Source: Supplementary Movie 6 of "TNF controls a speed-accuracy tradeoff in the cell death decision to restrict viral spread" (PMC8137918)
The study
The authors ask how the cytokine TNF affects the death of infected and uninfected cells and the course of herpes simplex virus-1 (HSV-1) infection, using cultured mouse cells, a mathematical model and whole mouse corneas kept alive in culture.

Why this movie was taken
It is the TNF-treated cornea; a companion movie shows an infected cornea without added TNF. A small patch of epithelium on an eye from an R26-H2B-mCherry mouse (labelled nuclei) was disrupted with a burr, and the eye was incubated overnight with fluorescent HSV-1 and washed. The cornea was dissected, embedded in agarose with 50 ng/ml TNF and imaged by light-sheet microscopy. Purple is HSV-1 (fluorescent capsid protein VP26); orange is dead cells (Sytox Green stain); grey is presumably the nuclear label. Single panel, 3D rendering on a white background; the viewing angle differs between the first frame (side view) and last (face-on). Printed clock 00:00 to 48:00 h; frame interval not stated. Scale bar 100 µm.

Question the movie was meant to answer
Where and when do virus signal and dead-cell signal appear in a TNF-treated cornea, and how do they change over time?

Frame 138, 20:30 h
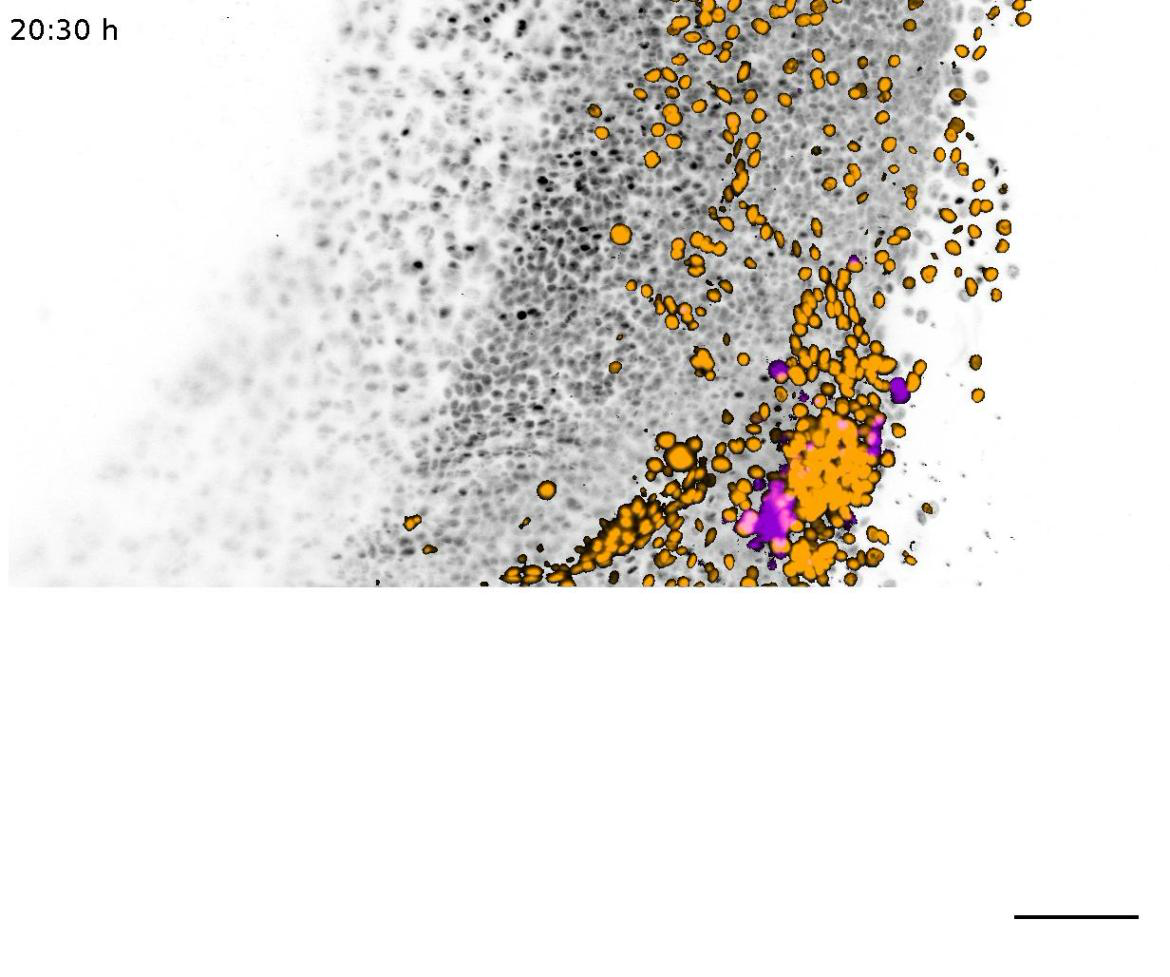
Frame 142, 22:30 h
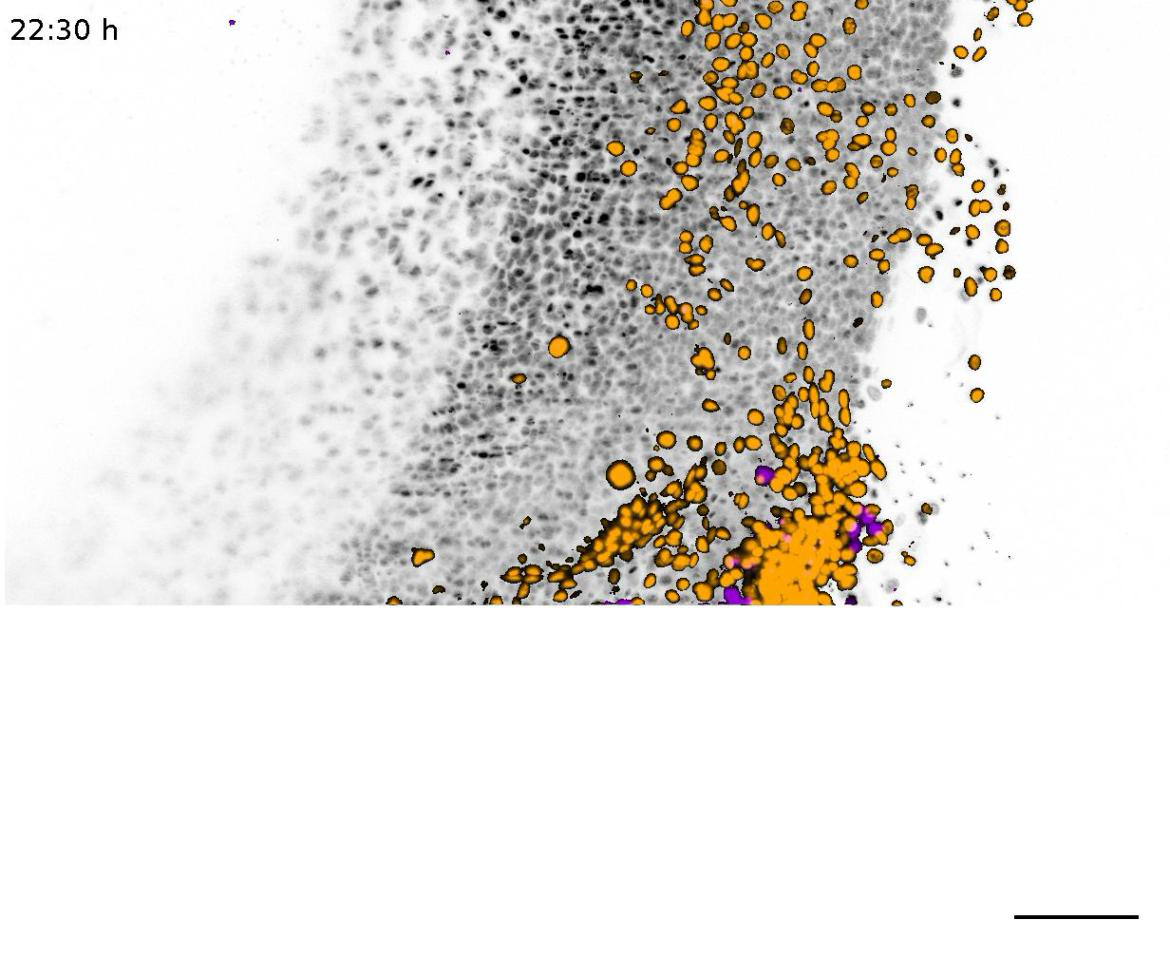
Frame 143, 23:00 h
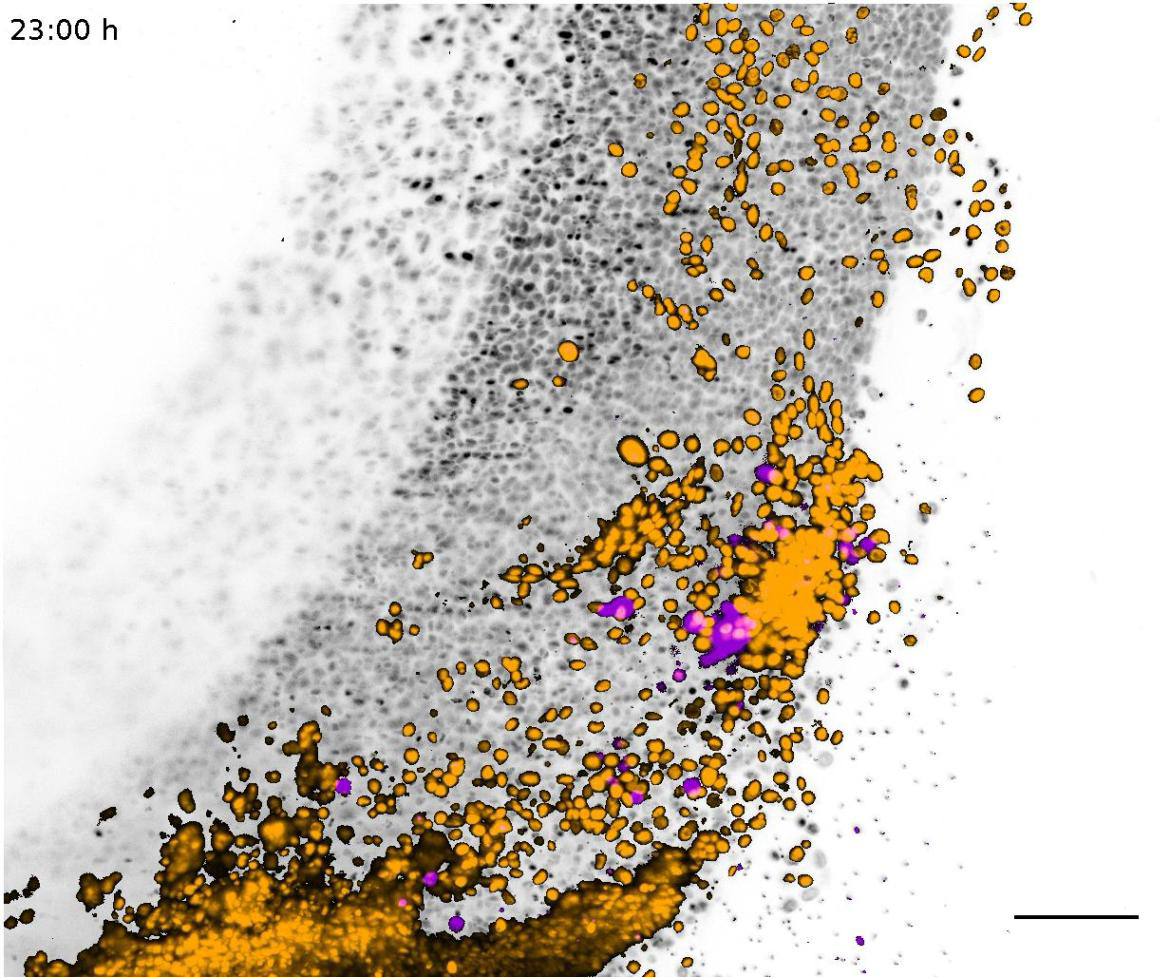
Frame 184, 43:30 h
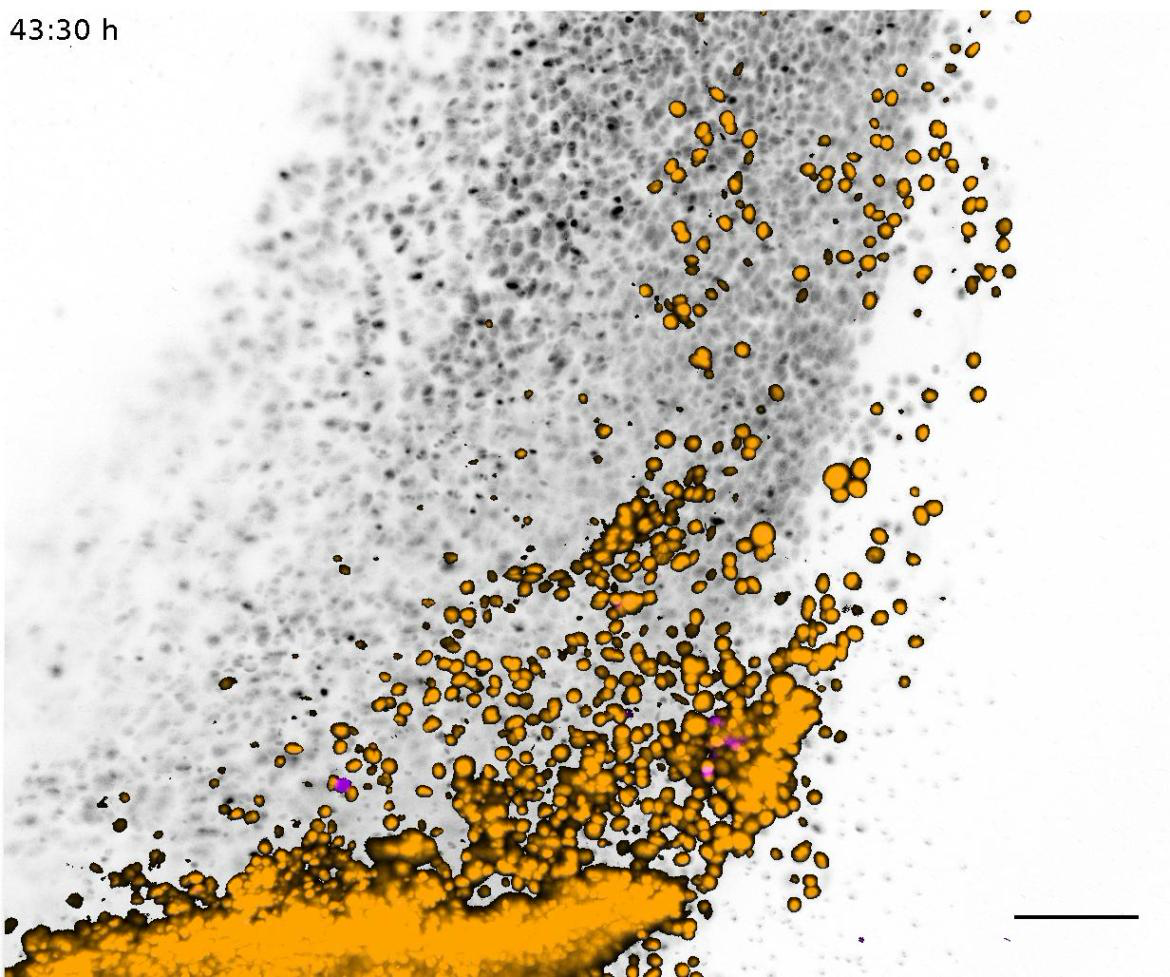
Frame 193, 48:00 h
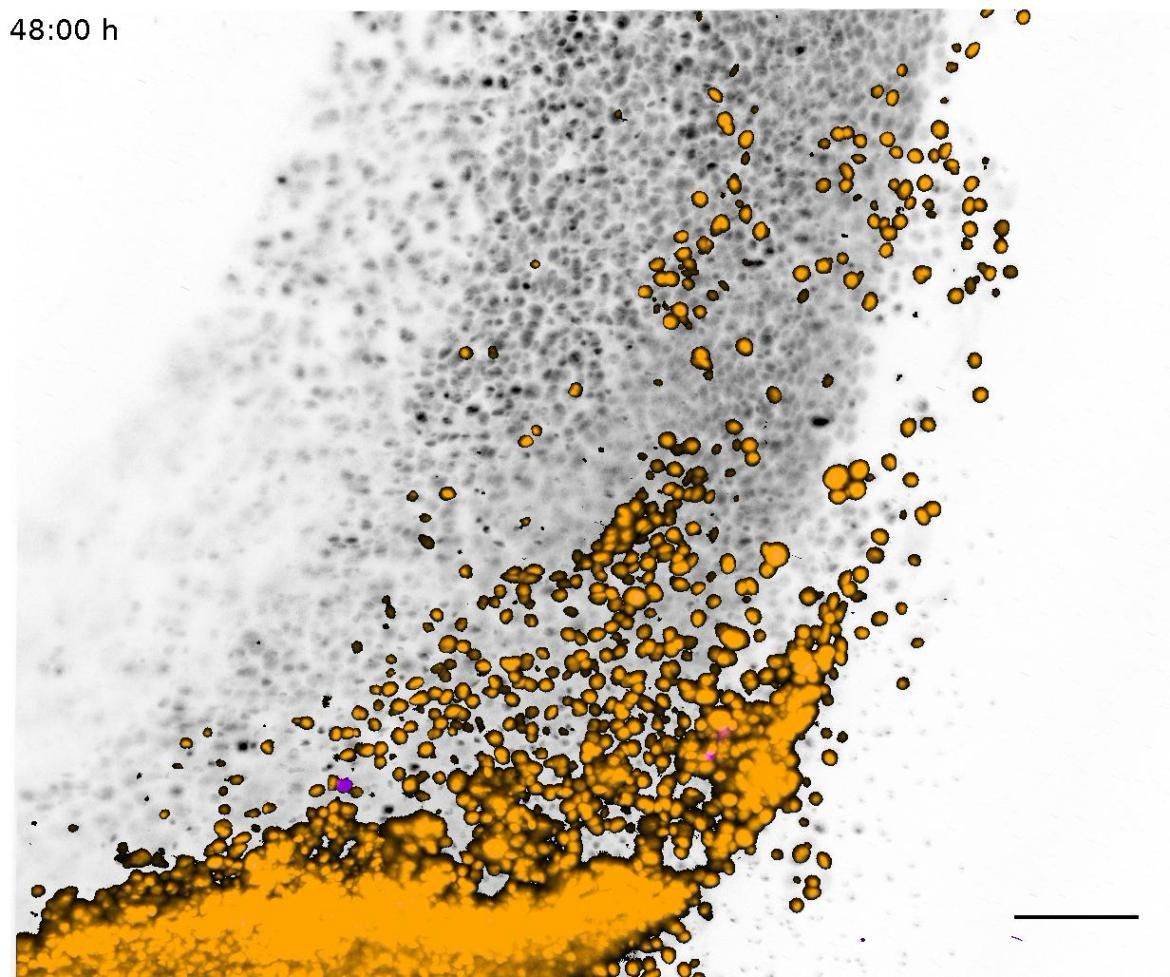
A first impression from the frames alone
Abrupt Sytox loss at 32:30-33:00, possibly sloughing of a dead surface film that also removes infected cells. Seen: over 40% of Sytox signal in the upper region disappears between consecutive time points, while elongated dead cells and the outer fringe remain. Between the sampled 30:00 and 35:00 frames the cluster's solid dead core also breaks into separate bodies, and an isolated VP26 cell dims at about the same time. Known: corneal surface cells desquamate. Inference: a film may have detached at once. Part of the VP26 decline would then be physical removal rather than death of infected cells in place. VP26 was already falling before this step, so sloughing cannot explain all of it.

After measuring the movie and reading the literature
A loose patch of dead cells vanishes
In one TNF-treated, virus-infected mouse cornea, a loose patch of dead cells shifted as a group and then disappeared from view within half an hour, while dead cells beside it stayed; whether it peeled off is unproven, and virus did not drop with it.

The first reader saw a sudden loss of dead-cell signal at 32:30-33:00 and suggested that a dead surface film sloughed off, removing infected cells too. The loss is real. Displacement is the likely cause. Detachment was not tested, and the viral part is not supported for this film.

This is one event in one cornea. The upper dead-cell area falls 43% in one half-hour step and does not recover, the largest lasting loss after 23:00. The loss is selective: 45 of 111 dead bodies vanish, and 42 of those 45 had been moving, whereas only 3 of 54 static ones go. The outer fringe, elongated dead cells, lower band and gel particles do not change. A focus, laser or display change would not choose movers.

Before the loss the mobile cells shift together toward the top of the view. The shared motion clearly beats a random control in four of five intervals: 26 of 53, 14 of 59, 22 of 37 and 23 of 57 cells. The fifth is borderline, and no shared vector is found at the vanishing step. Living tissue crept the opposite way until about 32:00 (modest correlations), and intact nuclei remain below.

Several results limit the story. Of the 45 lost cells, 22 were too far from the edge to slide out at the earlier speeds. They must have sped up, moved in depth or broken up. Mobile dead cells had been gathering at that edge for hours, so the patch may have swung back out without detaching. A clump drifting past at 36:30 looks like debris, but the same search flags 13 objects before 23:00, so it is not proof. I put displacement at about 80% and true detachment at about 50%.

No virus was detectable in the film zone, although cells that had already lost the label would be missed. Virus in the cluster shows no step at 33:00; its decline becomes somewhat steeper later. One isolated virus-positive body vanishes one step earlier, outside the film, leaving a remnant.

The companion cornea without TNF shows no comparable loss, 0 of 1, but one cornea per condition says nothing about TNF. The paper does not describe the event; Fig. 5 shows one later time point. Desquamation of infected cultured corneas is known (PMC7375596). What is left is one timed example, and a caution that late dead-cell totals may miss cells that have left.

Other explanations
(1) Stage, focus, laser, stain or display change. For: nuclear-image sharpness drifts slowly down. Against: 51 of 54 static dead cells survive the step, controls unchanged. About 3%.

(2) Dead nuclei breaking up or fading in place. For: 22 of 45 lost objects were more than 80 px from the exit edge, and no shared vector was found in the last step. Against: loss picks out movers, 42 of 45, and takes one step. About 12%.

(3) The group shifted within the cornea, in depth or past the top crop, without detaching. For: the view is cropped; mobile dead cells had gathered at that edge earlier. Against: a clump of dead cells passes later at 36:30. About 30%; this is part of displacement and not separable from detachment here.

(4) View-fusion or drift-correction error; Methods say both were applied. Against: moving and static cells are intermixed, and static ones stay. About 5%.

(5) This film carried off VP26-positive cells. For: an isolated VP26 body vanishes at 32:00-32:30. Against: it lies outside the film, its neighbours stay and a small positive remnant persists. About 5%.

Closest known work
Nearest: PMC7375596 (passages opened): HSV-1-infected human corneas in ordinary organ culture showed extensive desquamation over days. Same: surface loss from a cultured infected cornea. Left as new: timing of one patch-wise loss to a half-hour step, after group motion, in a TNF-treated mouse cornea.

PMC4392221 (passages opened): TNF and TLR stimulation cause gut epithelial shedding. Same: inflammatory shedding. Differs: gut, no HSV-1; here TNF's role is untested.

PMC5309814 and PMC12068712 (passages opened): HSV-1 in pig corneas; no shedding result in the passages returned.

PMC10066035, PMC11998495, PMC4239109 (search summaries only): extrusion of enterovirus-infected cells, shedding of measles-infected cells, desquamation of frog corneal surface cells.

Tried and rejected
Reading the 36:30 clump (1870 px, 52 µm, about 22 dead-nucleus areas) as the film itself: it is the only such object after 23:00, but the same search flags 13 objects before 23:00, when tissue and dead cells move more, so a clump is not specific to this event.

Exit of the whole film by sliding past the top edge: 22 of 45 lost cells were too far away.

Motion by patch correlation: unreliable with static and moving cells mixed; replaced by object voting with a null.

A floating grey group at 48:00: cannot be linked to the film.

A virus step at 33:00: not found.

A repeat in the control: not found.

